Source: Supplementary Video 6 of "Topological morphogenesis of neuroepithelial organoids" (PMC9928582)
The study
The authors grow neuroepithelial organoids from mouse embryonic stem cells as free-floating aggregates, with or without retinoic acid (RA) added on day 2, and use 3D imaging and surface reconstruction to study how tissue shape and topology (the number of separate lumen-enclosing epithelial lobules, and the passages through them) arise.

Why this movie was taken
It follows one RA-treated organoid (250 nM RA) from day 2 to day 4; a companion movie shows an untreated one. The organoid was labelled with SiR-actin and imaged by light sheet microscopy, with a z stack every 30 min (3 µm steps, 200 µm depth). The movie shows not raw fluorescence but triangulated surfaces segmented from the actin signal: transparent magenta is the organoid outer boundary; green is the apical surfaces, which enclose the fluid-filled lumens. Single panel, no scale bar. The printed clock runs from 7.5 to 53.5 hr, probably hours after RA addition.

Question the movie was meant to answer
How do the number, shape and connectivity of the apical surfaces, and the outer form of the organoid, change over time under RA, if at all?

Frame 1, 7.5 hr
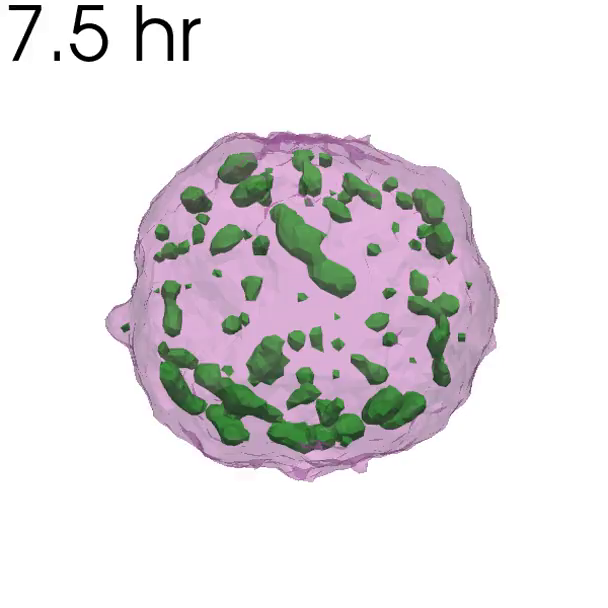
This organoid is a free-floating ball of mouse embryonic stem cells turning into neuroepithelium. As such cells polarise, they point their basal sides outward or toward neighbouring epithelial units, and gather F-actin and junctions at their apical sides. Where apical sides face each other, the cells separate their membranes and fill the gap with fluid, making a lumen. The SiR-actin segmentation therefore maps where apical surface exists and which patches are continuous. Epithelia can then change topology by fusing with a neighbour, which lowers the lumen count, or with themselves, which opens passages through a single unit. The experiment asks how RA, which promotes neural differentiation, affects that sequence.

At 7.5 hr polarity has been set up locally in many places, without one shared apical axis. Dozens of separate apical surfaces lie inside one compact, roughly round outer boundary. Many larger ones sit a short distance beneath that boundary, probably about one cell layer deep, although the projection flattens depth. Several are elongated, and the largest has a waist, which could reflect an earlier merger of two lumens or growth along a row of cells. The smallest may be nascent lumens or just actin-rich foci. No apical surface yet spans the tissue, so the organoid is still a mosaic of small epithelial units.

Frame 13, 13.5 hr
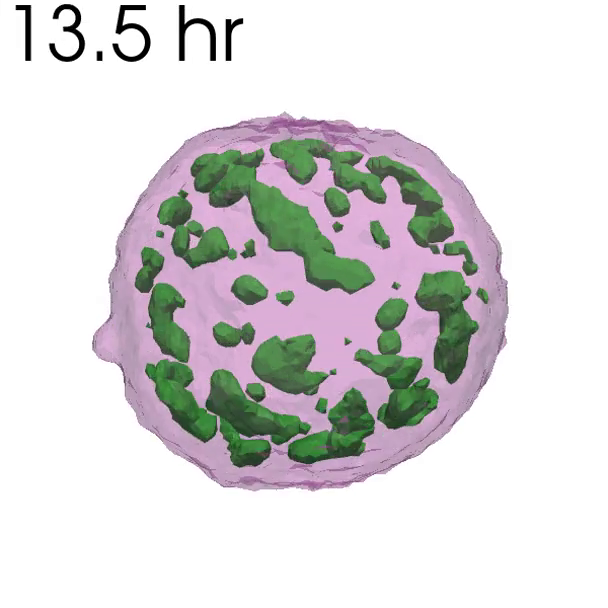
The epithelial units are now coarsening: apical surface is being concentrated into fewer, larger patches. Many of the tiny foci have gone, while the elongated surfaces beneath the outer boundary have thickened and lengthened. Fusion probably contributes. The large apical surface in the lower half gained a small neighbour as a side lobe within the first hour and kept it for several hours. By 13.5 hr the big waisted surface meets the cluster above it, although overlap in depth could mimic that contact. Growth must also contribute, since isolated patches have enlarged without touching anything, consistent with more cells exposing apical membrane or with fluid entering. Some lost foci may simply have been unstable actin accumulations, including the one in the small outer bud.

The organoid widened by less than a tenth and its outline became smoother, probably through proliferation and tighter outer packing. Apical remodelling is therefore outpacing outer shape change, and the tissue still contains many separate units.

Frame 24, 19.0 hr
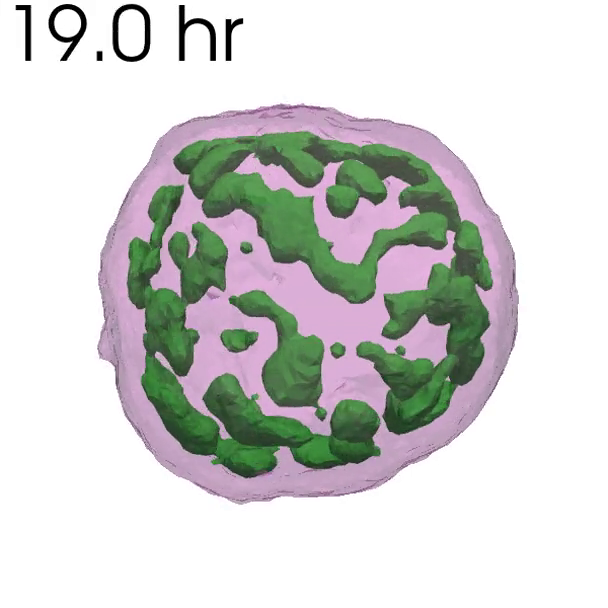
Neighbouring epithelial units are now joining end to end, turning compact apical patches into branched strips. The big waisted surface keeps the lobe it met earlier, which supports fusion there. Its other end touches a small oval neighbour by 15.5 hr and, through it, links to the flank surface by 16.5 hr. By 18 hr it also has a neck to a patch higher on that flank. A second merger is clearer still: an isolated oval patch lengthens toward the large lower surface, then joins it between 17 and 18 hr.

Not every link lasts. By 19 hr the first bridge has gone, leaving the former oval patch with the flank surface, while the newer neck persists. Narrow junctions may therefore break again, although a neck thinner than the segmentation resolves would look the same.

Along the upper periphery, patches now form a nearly continuous arc, partly perhaps through overlap in depth. The outer boundary expands only slightly, so reconnection inside still outpaces growth.

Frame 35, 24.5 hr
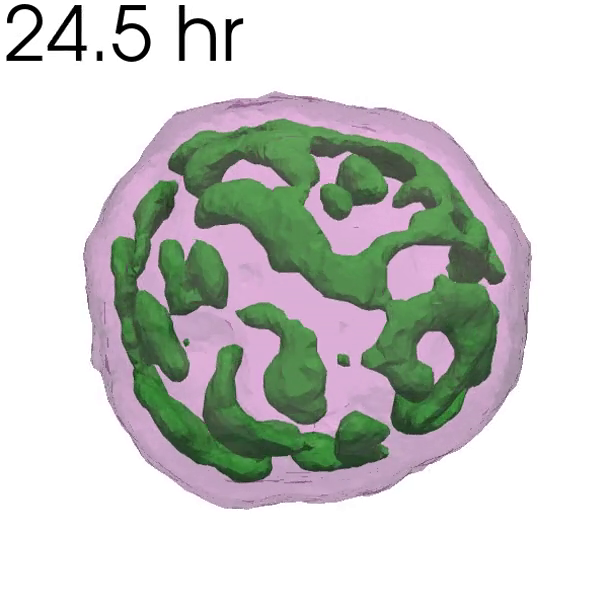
Neighbouring epithelial units are fusing into a network, and some apical surfaces now close on themselves into loops. The clearest fusion involves the isolated patch at lower left. It stays separate through 23 hr, gains a thin neck to the strip below by 23.5 hr, and becomes its smooth, finger-like end by 24.5 hr. A neck that widens within about an hour suggests that local contact opens first, then cells around it rearrange and perhaps fluid pressure rounds it out.

The bridge from the big surface to the flank, gone at 19 hr, returns by 20 hr and is present to 24.5 hr. The raw actin of the same organoid (companion movie) stays faint across it, so this link is weaker than the smooth surface suggests. The flank strips close a ring by about 22 hr, and its opening persists; the actin is also dark inside it. If this is not overlap in depth, the lumen now encircles a column of tissue, so fusion is creating passages as well as lowering the lumen count. The big surface also joins the upper arc around 22.5 hr. The apical surfaces spread faster than the organoid grows: their projected area rises by about 19% and the outline's by about 10%.

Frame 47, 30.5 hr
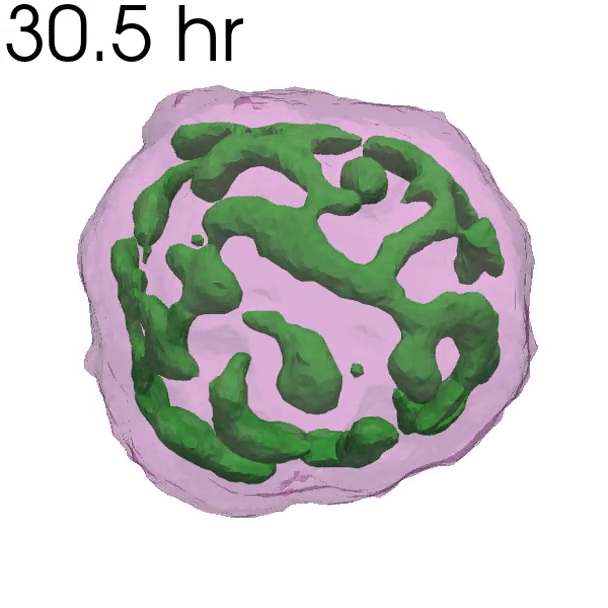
The epithelial units are still fusing, but links also come and go, so the network is exchanging partners rather than simply gaining connections. The big surface's bridge to the flank ring is cut at 25–25.5 hr, is back by 26 hr and then blends into a smooth strip. The smaller of two isolated upper patches joins the junction of the big surface and upper arc by 25.5 hr and remains as a side arm. The big surface's stem to that junction is lost for a moment at 28.5 hr, leaving the arm on the arc.

The big surface's tip meets the paired lobes by 26.5 hr and keeps a narrow contact to 30.5 hr, while those lobes round into one body continuous with the left strip. Their neck to the teardrop-shaped central surface appears at 26.5 hr, flickers and is gone from 29 hr. Raw actin (companion movie) still shows a faint thread there, so this neck may be too thin to segment rather than cut.

The ring's opening narrows but survives, and a gap now interrupts the upper arc. The apical surfaces have stopped spreading: their projected area peaks near 27.5 hr and ends unchanged, while the organoid's grows about 7%. The tissue outside the peripheral lumens therefore starts to thicken.

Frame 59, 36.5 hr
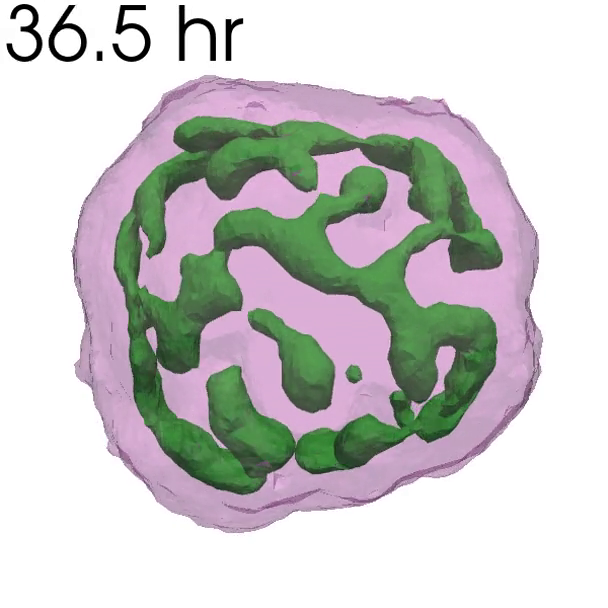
The epithelial units keep exchanging partners, and here one lumen passes from one unit to another. The remaining isolated upper patch fuses with the side arm by about 32.5 hr. The stem from the arm to the big surface is cut at 33.5 hr, so arm and patch hang from the upper arc alone. By 34.5 hr that stem is back and thickening, while the one toward the arc thins by 35.5 hr and is cut by 36.5 hr, leaving arm and patch on the big surface. The raw actin (companion movie) follows the same switch. The tissue on either side of the lost stem probably met and joined as the apical faces closed, so fission balances fusion.

The big surface's contact with the paired lobes nearly breaks at 31 hr, then broadens, making real fusion likelier than overlap. The teardrop's neck reappears from 31 to 32 hr and again only at 36 hr, but a faint actin thread spans it between times, so it is probably a thin strand near the limit of segmentation.

At the periphery, the upper arc's gap closes apart from one reopening at 36 hr, and the lower strip reaches the flank ring by a thin neck, while the finger-like surface pulls away from its lower neighbour. The outline widens about 4% with no gain in projected apical area, and the outer tissue thickens further.

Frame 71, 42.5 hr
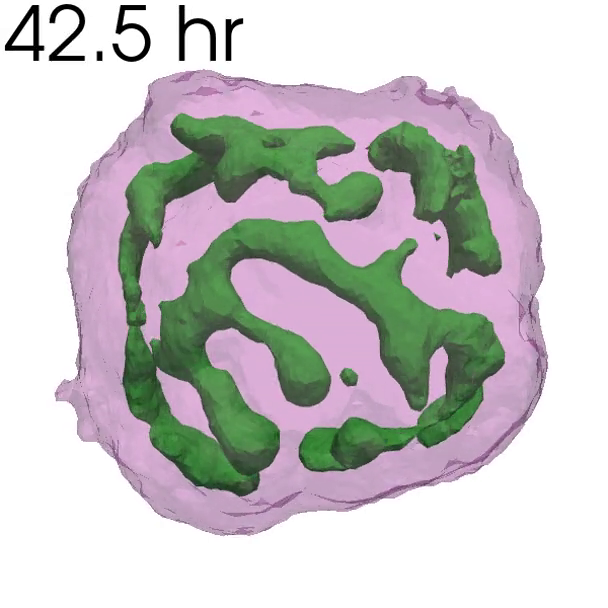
The epithelial units are now gathering the interior lumens into one branched central surface, while that surface loses its links to the upper periphery. The teardrop surface rejoins the former paired lobes by 37.5 hr, and this time its neck widens into a smooth arm. Repeated contact can therefore end in lasting fusion, probably once enough cells rearrange around the opening. The finger-like surface touches the same body by 39.5 hr and merges broadly by 42.5 hr.

The side-arm patch changes partners again. The upper arc touches the arm, separates, then joins it by 39.5 hr. The old stem to the big surface thins to a thread and is gone by 42.5 hr, so fusion came before fission, and the lumen returns to the upper arc. The bridge to the upper flank also thins, breaks by 40.5 hr and leaves a shortening stub, consistent with apical surface retracting. A gap reopens in the upper arc.

The outline widens about 4%, at the same steady pace as before, and becomes less round. Projected apical area rises only about 3% against 7% for the whole organoid, so growth still goes mainly into the tissue outside the lumens.

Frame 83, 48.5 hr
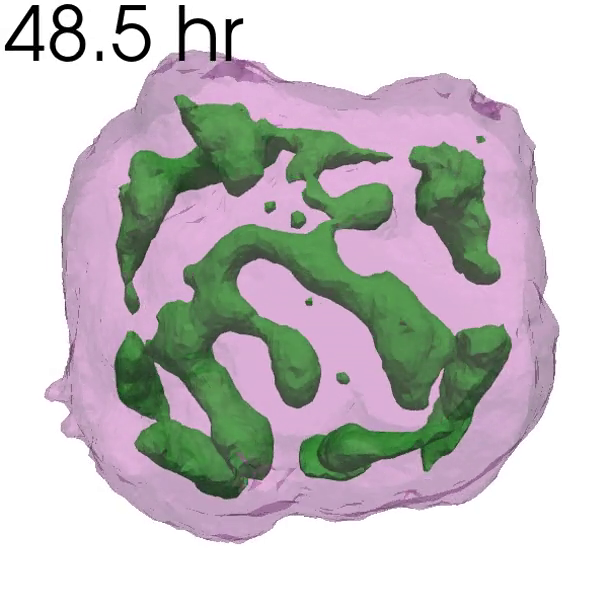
The epithelial units are still trading connections, with losses now at least matching gains. The stub on the central surface sinks to a low bump by about 44.5 hr, and the fragment beyond it dwindles, supporting retraction after the broken bridge. The left peripheral strip pinches apart by 46.5 hr and its ends draw back. The central surface's broad bridge to the right flank also narrows by 44.5 hr to a contact or overlap in depth, broadening again only briefly at 47 hr, so that ring may have opened.

A hump on the central surface rises toward the side-arm patch and reaches it only at 48.5 hr, while the patch's neck to the upper arc has become thin. The raw actin (companion movie) is faint where hump and patch meet, so an open lumen there is doubtful. The upper flank strips instead consolidate into one compact mass, perhaps by local fusion and filling of a gap.

The outer boundary grows about 4–5%, and bulges at the top separate more clearly. Projected apical area barely changes, so the tissue outside the lumens keeps thickening.

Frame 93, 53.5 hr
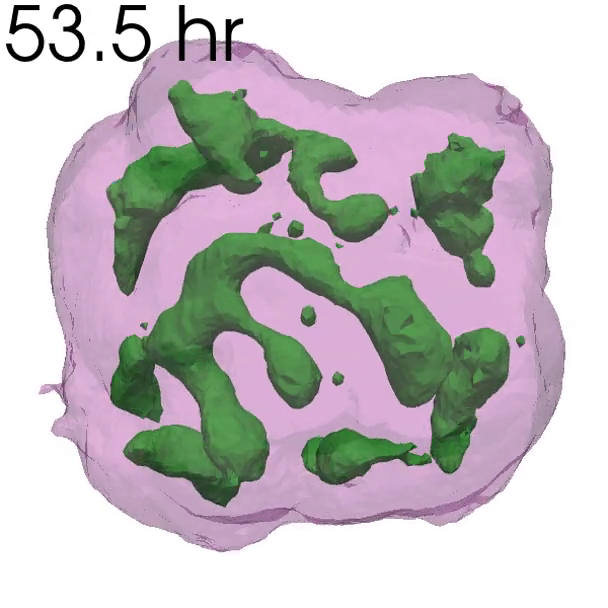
The epithelial units keep swapping links to the end. The side-arm patch's link to the central surface looks thicker by 49.5 hr but is cut by 51 hr. The hump left behind sinks away by 53.5 hr, while the neck to the upper arc becomes sturdy. Actin across the cut link stayed faint even at its widest (companion movie), unlike the patch's earlier bridge to the big surface. It may therefore have been close apposition rather than an open lumen that later closed.

The central surface broadly rejoins the right flank by 51 hr, supporting real refusion, but this narrows again to a contact or overlap by 53.5 hr. The lower strip detaches from that flank, touches it briefly and parts again; the lower-left strip also separates from its neighbour.

The outer boundary widens about 4% and its clefts deepen. The clefts on the right and at the bottom face gaps between peripheral lumens and the deepest, at the top, sits at the edge of one, but those on the upper left face no gap. Epithelium around some lumens may thus be bulging as its own lobe. Overall, dozens of early patches have become one branched central surface and several separate peripheral ones, still without one stable, fully connected lumen.

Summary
The cells of this RA-treated organoid polarise locally, place apical sides face to face and open lumens between them. Neighbouring epithelial units then fuse, joining their lumens, or separate again.

At 7.5 hr about 45 apical pieces could be told apart inside a compact ball. By 13.5 hr many small foci had gone and the remaining patches had enlarged. From 13.5 to 24.5 hr units joined end to end into branched strips, some apparently closing into rings. From 24.5 to 36.5 hr links formed and broke, and one side-arm lumen passed from the upper arc to the big surface; by 42.5 hr it was back on the arc. By then a branched central surface had absorbed the teardrop and finger-like surfaces but lost its links to the upper periphery. By 53.5 hr further breaks had separated peripheral surfaces, and the right-hand ring may have opened.

Two phases stand out. Until about 27 hr the apical surfaces spread, their projected area rising about 2.7-fold while the organoid's grew by half. After that projected apical area stayed nearly constant, the organoid kept growing at the same pace, and its outer tissue thickened. Overall the outline's diameter grew by about 44% and its projected area doubled. Growth, fluid and tissue rearrangement probably all contribute; their shares were not measured.

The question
The movie answers it partly. The number of apical surfaces fell sharply, mainly between 7.5 and 24.5 hr, to about six in projection, and rose slightly again after 42.5 hr. Connectivity kept changing: fusion dominated at first, then fission balanced or exceeded it. No single lumen connected everything, unlike MDCK, pancreatic and epiblast spheres, which fuse to one lumen (PMC12238380). The outer form was roundest near 25 hr, then lost roundness gradually; about half of that loss came before 42.5 hr.

In the companion untreated organoid, apical surfaces kept spreading into one broad, perforated sheet, covering about 46% of the outline at the end against 33% here, and the outer clefts stayed shallower. That fits an RA effect on topology, but it is one organoid each.

Loops, especially on the right flank, remain uncertain because one projection can hide gaps in depth. The raw actin in a companion movie shows that some links that come and go in the surfaces are thin or faint strands near the limit of segmentation.

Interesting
The right and bottom clefts face gaps between peripheral lumens at 53.5 hr, but clefts and gaps do not match around the outline as a whole. Shallow dents were already at both places at 30.5 hr, when the lumens behind them had not visibly parted, so a dent may come before the split. Unsure, because depth is hidden. Test: measure surface curvature against lumen gaps in 3D over time, and puncture single lumens.

The tissue between peripheral lumens and the outer boundary roughly doubles in apparent thickness, from about 7% to 10% of the organoid's diameter, and the relative rise starts only after 24.5 hr, as apical spread ends. Neural progenitors elongate into a pseudostratified layer (PMC4309187), which may be the cause here. The untreated organoid thickens at least as much, so RA is not required. Fairly sure of the thickening, unsure of the cause. Test: mosaic membrane and nuclear labels to measure cell height and layering.

The side-arm lumen switched from the upper arc to the big surface and back, and actin follows both switches, so lumen bridges can truly reverse. By contrast, the teardrop's on-off contacts are probably one thin strand. In pancreatic organoids low pressure with fast proliferation gives complex, narrow lumens (PMC12807866), and low pressure might explain reversibility here. Fairly sure of reversal, speculative on mechanism. Test: fast imaging of ZO-1 and a luminal dye, with myosin inhibition or changed osmolarity.

